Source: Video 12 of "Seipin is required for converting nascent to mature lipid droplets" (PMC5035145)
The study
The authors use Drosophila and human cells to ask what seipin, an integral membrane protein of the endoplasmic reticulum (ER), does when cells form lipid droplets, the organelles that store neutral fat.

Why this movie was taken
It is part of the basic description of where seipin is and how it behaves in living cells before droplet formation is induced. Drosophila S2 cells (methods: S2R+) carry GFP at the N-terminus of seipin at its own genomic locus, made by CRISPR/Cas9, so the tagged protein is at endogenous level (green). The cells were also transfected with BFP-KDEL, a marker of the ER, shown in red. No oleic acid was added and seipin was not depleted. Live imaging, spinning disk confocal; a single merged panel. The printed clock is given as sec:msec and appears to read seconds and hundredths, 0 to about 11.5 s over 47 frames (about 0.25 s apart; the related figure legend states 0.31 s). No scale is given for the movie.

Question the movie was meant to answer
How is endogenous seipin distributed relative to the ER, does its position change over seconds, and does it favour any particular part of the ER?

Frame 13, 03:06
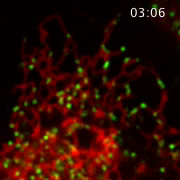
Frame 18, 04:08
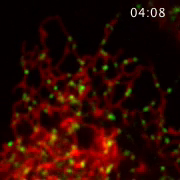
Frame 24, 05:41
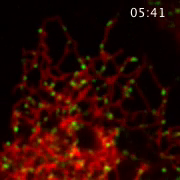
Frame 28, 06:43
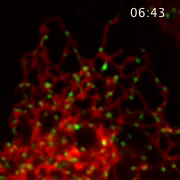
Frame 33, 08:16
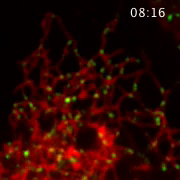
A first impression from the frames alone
Bright seipin signals recur at one ER site, suggesting a hotspot rather than only chance encounters. Seen: a strong seipin signal lies at almost the same spot below the branch point in frames 11-16, a spot is there again in frame 22, a very bright one in frames 27-31, and a bright one again close by in frames 37 and 43, with dimmer or dispersed foci in between. The notes treat each gathering as a passing encounter, but the repeated place is not explained by that. Inference: the site may briefly hold passing oligomers (curvature of the ring, a contact site, a nascent droplet), or it may hold one persistent focus whose brightness changes as neighbours overlap it or as it moves in depth. Local tubule density could also funnel foci there.

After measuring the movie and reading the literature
Seipin "hotspot" is within reach of chance wandering
Moving seipin spots do return several times to one short strand of the ER in one cell, but simulated spots wandering at random on the same network make an equally strong gathering place somewhere at the cell edge in about 4 to 8 of every 10 runs, so a special holding site is not shown.

What is missing comes first: there is one optical plane, one cell, no droplet or contact-site marker and no second untreated movie, so why foci gather at any place cannot be tested here.

Seipin sits in the ER as bright foci that slide along tubules. The first reader saw strong signal recur on one small strand and proposed a hotspot. The recurrence is partly real. Corrected for heavy GFP bleaching, the strand carries over three times the average green signal in 27 of 47 frames, mainly frames 11-18, 24-32 and 41-46. But the bright spot of frame 37 is on another strand about 9 px away, ordinary single foci are present between spells, and in the first ten frames the place is unremarkable. Some blobs are elongated, as two neighbours would be; the brightest, in frames 28-31, are fairly compact.

Do repeated visits need a special site? I let 110 foci walk at random on the measured ER, with a step tuned to the movie's persistence; it agrees with the speed in the paper. With nothing to hold them, the strongest peripheral place equalled the observed one in 48 of 60 runs when foci used ER area evenly and 23 of 60 when they followed the KDEL signal. A site with as many occupied frames in as many visits appeared in 32 and 14 of 60. A gathering place of this kind is therefore expected fairly often.

Some results pull the other way. The strand chosen on frames 11-20 was hot again in frames 28-47, which random walks matched in only 8 and 5 of 60 runs. That is borderline, and it depends on starting at frame 11: choosing on frames 1-23 picks a different place, which is ordinary later. Named in advance, this strand would be unusual (0 of 120), but it was named because it was bright. The movie is also slightly more persistent at longer lags than the model. A planted 20-fold trap would stand out far above the data, but a 5-fold trap would not. Strong capture is excluded within the model; weak capture is not.

The paper reports no preferred ER domain and foci that survey the ER. One track in its Fig 6B is densest near this spot and extends elsewhere, but no dwell or occupancy is analysed. Network shape alone is known to create places where diffusing particles meet, and true tether hotspots were established elsewhere with non-tether controls. The recurrence is seen; a hotspot is not shown.

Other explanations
1. Weak trap at the strand (contact site, curvature, nascent droplet), about 17%. For: borderline split test; 0 of 120 at this named place; a planted 5-fold preference gives site means of 6.1 (uniform) or 3.0 (KDEL-weighted), so 5.5 is compatible and my test could not detect it. A 20-fold trap gives 18-26 and is excluded under this model. Against: not hot in frames 1-10, no excess over the field-wide null, no marker, no oleic acid.
2. One persistent focus changing brightness or depth, about 5% as the whole account. For: some focus is present in most frames 11-34, and the brightest blobs (28-31) are compact. Against: foci move in and out along the strand; position SD 1.4 x 2.3 px and brightness CV 0.42, against 0.8-1.5 px and 0.25-0.27 for two stay-put spots. It may hold within a spell, and that would need no hotspot.
3. Tubule density, about 3%: the strand is dim, thin ER (R about 37), so more ER does not explain it. Depth overlap is untestable.

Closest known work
Nearest: PMC10432226 (Scott 2023, passages opened). Same: diffusing pairs on real ER networks meet more often at "hot spots" from network structure alone. Differs: COS7, simulated pairs and photoactivated proteins, no seipin. Left as new here: only an occupancy test of seipin foci at one strand, with a null or borderline outcome.
PMC10830423 (VAPB 2024, passages opened): true tether hotspots, shown with a non-tether control; median dwell 0.56 s. Differs: other protein, single molecules.
PMC5035145 (source, passages opened): mobile foci, no domain preference, slower on droplets; no site-recurrence test.
PMC9935593 (seipin review 2023, passages opened): seipin foci stable at ER-droplet contacts. Differs: droplets present.
PMC6063926 and PMC7615794: abstract openings only; ER subdomains for droplet formation.

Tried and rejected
First simulation: a fragmented ER mask trapped walkers and inflated null hotspots (up to 18x); replaced by the main connected ER component and a matched step. Changing how fast simulated brightness fluctuates (KDEL-weighted) leaves the strength result at 45 of 60 (slow) and 26 of 60 (fast), and the 11-20 to 28-47 split at 5 of 60 and 2 of 60; these variants match lag-1 less well (0.54 and 0.45). Rank among dim-ER pixels (99.98th percentile or above) is chosen after the fact. Pair-correlation step estimate recovers only short steps; not used for calibration. Earlier readings withdrawn: that all bright moments look double (not so in 28-31), and wrong limits for the second and third spells.

